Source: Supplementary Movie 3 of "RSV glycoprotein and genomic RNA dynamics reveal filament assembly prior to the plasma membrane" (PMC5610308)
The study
The authors label the RSV G glycoprotein in living infected cells with a fluorescent lectin, soybean agglutinin (SBA), which binds sugars on G. They follow the labelled protein by spinning disk confocal microscopy and use drugs to test the roles of the cytoskeleton and molecular motors.

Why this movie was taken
It is the untreated, before-drug recording for a test of nocodazole, which disrupts microtubules; the frames carry the label "Without Nocodazole". Vero (green monkey kidney) cells were infected with RSV strain A2, labelled with SBA-Alexa Fluor 488 at 12 h after infection, and left for 1 h before imaging. Single panel, one channel shown in grey: bright signal is SBA-488, reporting RSV G. No other structure is marked. Imaged at 9 Hz and played in real time; 282 frames, so about 31 s if every frame is one acquisition. No scale bar or clock is visible in the frames supplied.

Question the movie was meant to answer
How do the RSV G-labelled structures behave, in position and in shape, over seconds when no drug has been added?

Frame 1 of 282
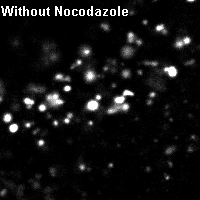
The system is a Vero cell making RSV proteins about 13 h after infection. Its secretory pathway glycosylates the viral attachment protein G and sends it to the plasma membrane. SBA binds terminal N-acetylgalactosamine and galactose, sugars expected on G's O-glycans, though it could also mark host glycoproteins. A lectin added to living cells should mainly reach G at the surface, so labelled G inside the cell after the 1 h wait has probably been internalized; in a human epithelial line, antibody-tagged RSV surface proteins enter by clathrin-mediated endocytosis (PMC2584630).

Two kinds of structure could then carry G: endosomes, moved along microtubules by dynein and kinesin, and RSV's own filaments, the elongated form in which virus assembles. Whether assembly finishes only at the plasma membrane is debated (PMC9262236). The authors recorded this cell to show filaments extending before nocodazole, so an elongating strand may be virus as well as an endosomal tubule.

Here G is concentrated in discrete structures of very unequal size and load, with little diffuse signal between them. Small puncta lie among large, intensely labelled bodies, and several touch as pairs or clusters. A few carry short tails or are elongated: candidate filaments, tubules or adjacent vesicles. Hazy discs are probably structures above or below the focal plane. A still frame cannot show whether any are moving.

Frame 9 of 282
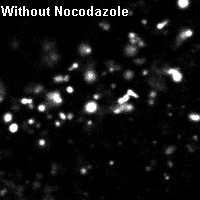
The compartments carrying G are moving and changing shape within about a second, each on its own course. The two intensely loaded bodies at the left edge stay almost still while others travel in different directions, so stage drift or whole-cell movement cannot explain it. Two heavily loaded bodies enter the field: one slides in steadily from the top, while the other bursts in from the right within the last few frames. That one looks elongated along its path, though blur during the exposure could contribute.

Shape changes accompany movement. The large knobbed body shifts away from its knob, which draws out into a curved neck. Farther up, a compact head advances from its paler partner, which becomes a trailing tail, and the central chain lengthens and narrows. Such stretching suggests local pulling on deformable membrane, probably by microtubule motors with part of the compartment held back, although turning filaments or overlapping vesicles could look similar. Two small touching puncta also separate, which need not mean fission.

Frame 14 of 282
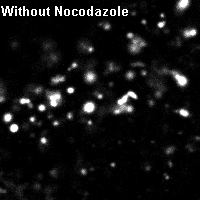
The G-carrying compartments switch between running, pausing and stretching within half a second, behaviour expected of cargo engaging and releasing motors rather than simply diffusing. The loaded body that burst in from the right slows to a near halt, edging back slightly at the end; it stays elongated, so blur alone does not explain its shape.

A bright punctum travels steadily toward the large cluster at left and ends against it. This looks like endosome docking, but fusion is not shown. The knobbed body keeps advancing as its neck draws into a long, faint tail, consistent with pulling against a held-back end. Its neighbour farther up does the opposite: the tail gathers in behind the head, leaving faint material behind.

Near the top right, a small punctum parts from a tailed one, possibly by fission. In the central chain, however, the end bead separates and then rejoins its neighbour, so a visible gap does not prove scission.

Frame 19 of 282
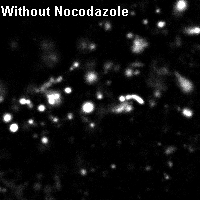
The cell draws some of its G-carrying structures out into thin strands within half a second, while the loaded bodies at the left edge stay put. Just above the left cluster, a short compartment draws out to roughly twice its length as a thin, beaded strand: one end barely shifts while the other extends away. The strand stays dim as it lengthens, consistent with G spread thinly between a held end and a motor-pulled one.

The central chain first closes its gap and forms a smooth, curved strand of even width. That form would suit a nascent RSV filament, which is what this recording was made to show, as well as an endosomal tubule; G alone cannot tell them apart. Its leading end then advances, and a round bead is left behind across a new gap. This could be fission, but the earlier rejoining means it could also be a thin, undetected neck.

The knobbed body loses its visible link to the faint material behind and becomes a teardrop, suggesting that its tail has released or thinned; its dimming and broadening probably reflect movement out of focus. The stretched body above it advances to the edge of the field and pauses there.

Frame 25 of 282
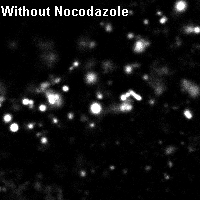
Tension on the G-carrying structures now seems to relax as well as build. The central strand first holds its smooth arc, then kinks sharply as its leading end retreats and the bead behind closes the gap. This buckling suggests that its ends are being pushed or drawn together, perhaps as a pulling motor lets go, and it weakens the earlier fission reading. A strand that kinks so readily is flexible, whether filament or tubule. The thin strand above the left cluster also fails to persist: its lower part thickens near the cluster, with a separate punctum beyond.

Beneath the chain, a large loaded body glides toward an irregular compartment, slowing near the end, while the compartment gathers into a compact mass. A small punctum leaves its brighter neighbour and travels steadily away, which looks like directed, probably motor-driven transport.

The stretched body near the right edge remains in place, its compact head narrowing away from a paler tail.

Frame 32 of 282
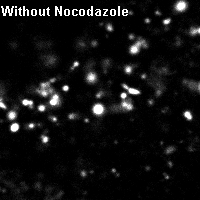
The cell pulls on its G-carrying structures at new points along their length, not only at their ends. The bend of the central strand draws out into a side arm, briefly making a branched shape; the old link to the bead then opens, and arm and body straighten into a tapered rod with a thicker far end. Probably a motor has gripped the bend while tension shifts away from the bead. A branch is easier to explain if the strand lies in, or is made of, deformable membrane than if it is one finished, free virus filament. The gap persists to the end of this interval, but earlier rejoining keeps scission unproven.

Farther up, a large compartment stretches steadily: its bright head advances while a paler, curved portion stays behind, again suggesting opposed pulling and holding. The hazy teardrop near the right edge also elongates as it leaves.

Of the two left-edge bodies, one now shifts inward and dims while its partner stays put, so its earlier stillness was a pause rather than permanent anchoring. The large body beneath the central strand edges forward without docking.

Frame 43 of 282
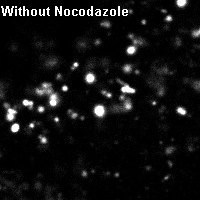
The cell draws the central G-carrying strand back to the bead it had seemed to shed. A thin bridge first appears across the gap, then bead and rod close up and become one thick body within about a second. This weakens the case for scission again: a neck too thin to detect may have persisted, although renewed contact or fusion would look similar. As the body shortens, its side arm dims and reaches farther away, consistent with a motor still pulling a thin extension from the bend while tension on the main axis relaxes.

At the left edge, an elongated compartment travels inward and comes to rest against the loaded body there; their outlines remain distinguishable, so contact is shown but neither docking nor fusion. Higher up, the stretched compartment's bright head pulls farther from its pale remainder, leaving only a narrow link. Near the right edge, a loaded body that had been nearly stationary swings round and glides inward, lengthened along its path, as expected when motors re-engage.

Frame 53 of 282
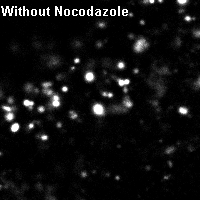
Tension on the G-carrying structures is released abruptly in one place and resolved by movement in another. The high compartment whose bright head had been pulling away from its pale remainder collapses within about a fifth of a second: the compact head is lost and the remainder becomes a broad, mottled, brighter body. Such fast recoil suggests that a pulling motor let go and the head flowed back through a surviving link, although focus shift or fusion could contribute.

The central body, by contrast, shortens into two lobes and shifts toward its side arm as the arm shrinks, as if the arm had been the leading end and the body is now drawn after it.

At the left edge, the elongated compartment moves off the loaded body again, so their contact was brief and caused no lasting fusion. Near the top right, a punctum runs steadily outward, then slows, while the body that had glided inward edges slightly back, consistent with motors pulling in both directions.

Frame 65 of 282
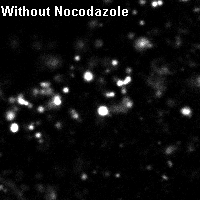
Motors, if they are what drives these shapes, now seem to be reloading membranes that had relaxed. The central G-carrying body, which had shortened into two close lobes, swings round and lengthens again over about a second, its lobes drawing apart but staying bridged. Stretching is therefore repeatable, as expected if motors bind, release and rebind the same compartment. The high mottled body, after its recoil, puts out only a short point.

In the left cluster, a two-lobed compartment briefly joins a pale arc of neighbouring membrane, then contracts into a single tapered body as the arc loses continuity. Fusion, or recoil of an existing link, could do this. Beside it, another compartment moves outward and lengthens into a beaded strand.

The large loaded body below the central one resumes its glide toward the irregular compartment, remaining round: cargo can travel without visible stretching. Near the top right, a punctum runs outward and leaves the field, while the loaded body lower on that side edges slowly outward, continuing its reversal.

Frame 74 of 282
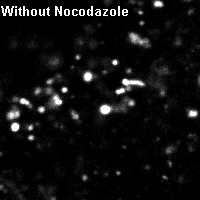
The cell appears to pass G-carrying material between compartments while drawing others out into strands. In the left cluster, the tapered body reaches through a curved bridge to the hazier body above the still one. Within about half a second the bridge breaks: the upper body shortens, while an intermediate piece moves down into the lower one, which becomes broader and two-lobed. This is the best hint so far of fusion followed by fission, although close contact or a neck too thin to detect remains possible.

The central body's outer lobe flows into a long, tapered strand while its inner lobe remains a rounded reservoir. Smooth extension over about a second is the behaviour the authors describe as filament extension, and motor pulling on a membrane tubule would look alike; the strand's swing suggests a changing track or direction of force.

The high body lengthens toward a faint neighbouring punctum, opposite its earlier point, so it may be either pulled or merging with the punctum. The loaded body near the right edge, meanwhile, continues outward.

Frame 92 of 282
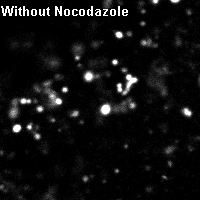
The cell shifts G-carrying material from one arm of a branched structure into another, as expected if motors on different tracks compete for it. The central strand first swings while a bump forms near its rounded reservoir. A nearby two-lobed compartment touches the reservoir for an instant and turns away without lasting fusion. Over about the next second the bump lengthens into a new arm as the old one shortens, fastest at the end. This reciprocal change suggests that material drains from the arm losing its pull, though rotation of a rigid fork could contribute. Two arms trading length fit a shared, deformable envelope better than two finished filaments.

The high mottled body gathers a compact, intensely loaded head that pulls away within about half a second, then nearly stops, leaving a smaller, dimmer remainder and a faint punctum behind the head. The gap lasts over a second, making fission more plausible here, although a thin neck could persist.

At left, the tapered compartment breaks into beads while the hazy body reaches toward it in a pale arc. The body near the right edge reverses inward, again suggesting bidirectional transport.

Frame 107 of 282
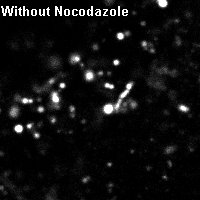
The cell drains the forked central structure into its winning arm. Within the first third of a second the fork's two lobes fall into line, and the arm's tip then advances steadily for over a second as a thin, tapering strand until it lies against the large loaded body below. Near the end, a thick bead slides down from the upper lobe and the thin stretch fills. G-bearing material therefore seems to follow the tip, as expected if motors pull the tip and the lobes act as reservoir; whether viral genome follows G into the strand cannot be seen with this label. Contact could precede fusion, but none is shown.

The neighbouring two-lobed compartment pivots slowly, then darts away intact, probably after motors engage.

Farther up at left, a hazy compartment draws over the bright punctum at its end, which becomes enclosed in its outline; this could be fusion, or overlap at different depths. The compact head that left the high compartment stays separate from its faint remainder, strengthening the case for fission there.

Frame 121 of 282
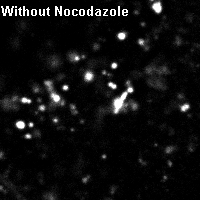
The cell brings the large loaded body and the strand together along one course, and the two can no longer be told apart. They lie side by side for roughly half a second; then the body moves onto the strand and their outlines become one. Within about another half second the combined shape is a spindle, pointed beyond the contact and tapering into the strand's upper part. The point lies where the strand's own tip reached the body, so overlap or brief adhesion explains the spindle as well as fusion does. Both are so bright that the signal is saturated, and a seam between them could not be seen.

In the left cluster, a loaded compartment tapers toward a hazy neighbour and becomes joined to it by a pale bridge, renewing the exchange suspected there.

The high compact head barely moves, and the faint punctum beside it closes up against it, while the larger remainder stays well apart, as expected if head and remainder have divided. The punctum enclosed by the hazy compartment again lies at its edge, favouring overlap or attachment over fusion.

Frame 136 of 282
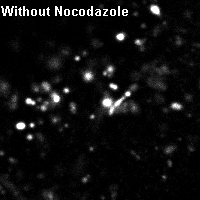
The cell separates the large loaded body from the strand again, so the spindle was probably the two lying over each other or briefly adhering. Over about a second the body bulges sideways off the strand, then rounds up beside it, still nearly touching and still brightly loaded. The strand is left as an intact, straight, beaded thread of much the same length, its lower tip being what made the spindle look pointed. It has pivoted slightly; that it survives contact with its shape unchanged suggests a structure with its own envelope, whether tubule or filament.

Two other links also come apart. In the left cluster the pale bridge disappears and the hazy neighbour rounds up; farther up, the hazy compartment leaves its punctum behind, strengthening the overlap reading.

Other structures move abruptly within the last third of a second. A round punctum above the strand, which had only been drifting, jumps against a pair of faint puncta and dims, suggesting that it changes depth as it meets them. The high compact head stays in place. The two-lobed body near the right edge swings round and moves inward, another reversal consistent with opposing motors.

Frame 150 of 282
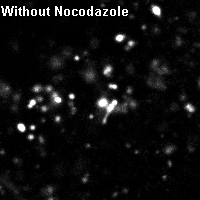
The cell moves the central G-carrying strand forward in inchworm fashion, as expected when a motor pulls one end and the held rear then lets go. For about the first second the rear bead creeps inward, away from a pale piece that rounds up and stays behind. Then, within about a third of a second, the bead snaps against the thick middle while the lower tip advances past the loaded body as a thin tail. Material gathers into a short, thick body as the tail lengthens, so stretching and recoil may together produce net travel. The loaded neighbour hardly moves, so the two are not rigidly joined.

The two-lobed body near the right edge continues inward only briefly, runs outward for nearly a second, then edges back, strengthening the case for opposing motors. The high compartment's remainder, which had been well away from its compact head, creeps back toward it without touching. In the left cluster, a pale arc briefly links two hazy compartments before they separate again, so contact there remains transient.

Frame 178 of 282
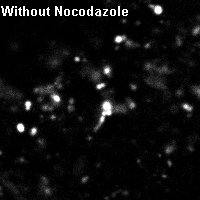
The cell stretches the central G-carrying strand again after its recoil, and its large loaded neighbour now follows. In the first second and a half the short, thick body thins into a beaded strand as its lower tip advances, another pull-and-yield cycle as expected from motors. The loaded body then closes onto the strand's rear, and their outlines stay merged for about a second. Because they separated after earlier contact, this could be tethering or overlap rather than fusion.

A stronger fusion candidate is the pair of puncta beside the still left-edge body: they meet within about a second, form a two-lobed body and gradually become one compact oval. Nearby, a bright punctum that had paused runs into the left cluster and dims, probably leaving focus.

Near the high compact head, a small punctum glides up to the pale remainder over about a second and a half, lies close beside it, then moves outward while the remainder stretches after it. The punctum came from elsewhere, so its departure is not fission; a passing tether or a shared track would explain why the remainder follows. The short rod above the central strand glides sideways and pivots without elongating.

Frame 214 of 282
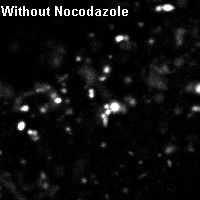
Opposing motors probably explain the clearest event here: the two-lobed G compartment near the right edge runs inward for over a second, turns, and returns along nearly the same path. It blurs near the turn, probably by changing depth, and stays in one piece. Vesicles carrying purified dynein and kinesin also reverse direction without other regulators (PMC10662051), so such a turn needs no special signal.

The central strand and large loaded body stay joined for the full four seconds, longer than before, favouring firm attachment or a shared membrane, though the body stays round. For about the first second the strand's dim tip still reaches outward, toward a small punctum; over the next two it shortens to roughly half, briefly forks at its tip and becomes a beaded chain, as if tension falls and material gathers into swellings.

Above it, a punctum broadens and pushes out a lobe that parts from it; the gap lasts over a second, so fission is plausible. The short rod pivots upright and glides toward the strand with its length unchanged.

At left, a hazy compartment extends a long, pale arc. The oval I took as a fusion candidate joins a fainter neighbour and becomes lobed again, weakening that reading.

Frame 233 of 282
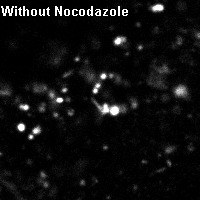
The cell reverses the pull on the central G-carrying strand, as expected when motors on one track let go and others take over. For about the first second the beaded chain smooths into a straight strand. Over roughly the next second the strand collapses toward the large loaded body, passing through a brief fork, while a thin new arm grows from its base almost the opposite way. A finished filament should not shrink and regrow so fast, so either a deformable envelope is being redrawn or filaments are moving in and out of one body. The loaded body stays round, and a narrow gap now separates it from the strand's thick base, favouring attachment over a shared membrane.

Above, the lobe that had parted draws back against its punctum, weakening the fission reading; the punctum then shows a pale, beaded tail on its other side. The short rod tilts and moves toward it.

A heavily loaded body runs in from the right edge for about a second, then nearly halts as it broadens and dims, probably changing depth. At left, the long arc breaks up and largely disappears, so this stretching too was transient.

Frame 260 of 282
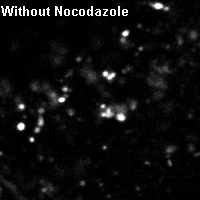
The cell redirects the pull on the central G-carrying strand once more, so the same structure has now been drawn out on several different courses. Its thin arm holds for about half a second, collapses into a lobed body, and a new arm shoots out inward at a steep angle to the old one, then retracts within about a second. This fits motors gripping briefly on crossing microtubules. A small bead stays beside it, while the loaded neighbour remains round and edges away, favouring loose attachment over fusion.

Above, the short rod meets the punctum and swings around it over about two seconds without losing its form, suggesting tethering. The heavily loaded body that had nearly halted near the right edge sharpens and runs back out of the field within a second, another reversal.

Beside the still left-edge body, a compartment gradually stretches into a beaded chain reaching a dim neighbour. The high head again pulls from its remainder, leaving a narrow link.

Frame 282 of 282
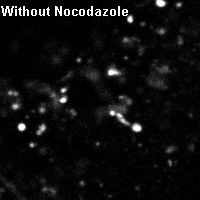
The cell draws the central G-carrying strand out yet again, this time along the path of its loaded neighbour. As that round body glides outward for the full two and a half seconds, the lobed material behind it loses its side lobe and lengthens into a tapered strand whose tip keeps close to the body. A thin tether could be towing the strand, or motors could be moving both along one microtubule. Their shared course favours a more lasting association than the loose attachment I suggested, though not fusion. The small bead touches the strand's rear, then parts again.

The high head breaks from its remainder within about a second and runs outward; the gap persists to the end, making fission plausible. At left, the beaded chain abruptly contracts into a two-lobed body, leaving its upper bead behind, while the still body stays put.

Untreated, then, G-carrying structures repeatedly run, reverse, extend and recoil over seconds. That suggests motor-driven transport of endosomes or filament-bearing bodies, but dependence on microtubules awaits the nocodazole comparison, and G alone does not show which strands are virus.

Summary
In these infected Vero cells, about 13 h after infection, SBA-labelled RSV G sits in discrete structures, probably endosomes holding internalized G together with strands that the authors identify as RSV filaments. Neither a membrane nor a filament marker is present here to confirm this. By 1 s, they were moving independently, running, pausing and changing shape. A central structure showed this best. It formed a strand by 2 s and grew a side arm by 3.4 s, shortened by 4.7 s, lengthened again by 8 s, and forked at about 10 s as one arm grew while the other shrank. It then advanced by stretching and recoiling (15–17 s), reached its farthest at about 20–21 s, changed direction repeatedly (24–29 s), and ended drawn out behind a large loaded body (29–31 s). Near the right edge, a two-lobed body ran inward and back along nearly the same path (20–24 s). Opposing motors pulling on deformable structures would explain these cycles. Apparent fusions and fissions mostly reversed or proved to be passing contacts, so lasting exchange of G remains unproven. Other structures hardly moved. Overall brightness falls by about a third, so slow dimming alone means little.

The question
Without drug, many G-labelled structures move over seconds in separate directions, with runs, pauses and reversals, and many extend into strands, branch, bead and recoil. A minority stay nearly still. The movie answers this descriptive question clearly for the structures in focus. Frames 14–32 show running and first extension, 74–107 the fork and its resolution, 136–150 stretch and recoil, 178–214 a full reversal, and 233–282 repeated redirection. It answers only partly whether structures fuse or divide, because overlap and thin necks cannot be excluded. It shows neither which strands are virus nor what drives them. The companion nocodazole movie helps with the second: bright structures stay almost in place and none is seen to extend a strand. After 1 s, about 90% of their combined bright area is still shared with the starting area, against about 48% here. Motion and extension therefore probably need microtubules, although the field there holds larger, brighter clusters. Elsewhere, nocodazole nearly abolished fast, directed movement of RSV ribonucleoproteins (PMC9262236), yet RSV filaments still formed in HEp-2 cells treated with it (PMC3396619), so moving a filament and assembling one may have different needs.

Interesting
First, the central strand grows arms from its side, and one lengthens as another shortens (frames 25–43, 74–107). Motors on crossing microtubules may compete for one envelope, or filaments may slide out of one body. In the study's two-colour movie, similar branched G strands also carry viral genomic RNA, which favours virus or its precursors over plain endosomal tubules. I am fairly sure of the shape change, less of the structure and cause. Imaging G and viral RNA with labelled microtubules, then inhibiting dynein or kinesin-1 separately, would test it.

Second, the large round body repeatedly meets the strand yet keeps its identity, and finally travels with it (frames 107–136, 150–282). This could be a tether, or sharing of a track. I am moderately sure they associate. Two-colour labelling of endosomes and the viral matrix protein, photobleaching one partner, and fast volumetric imaging would separate tethering from fusion.

Third, the loaded left-edge body only creeps while its neighbours run, and several dim structures away from the main cluster barely move. They may be anchored, lack active motors, or lie at the cell surface. The immobility is clear, its cause unknown. A surface-quenching dye, endosome markers and actin disruption would discriminate.

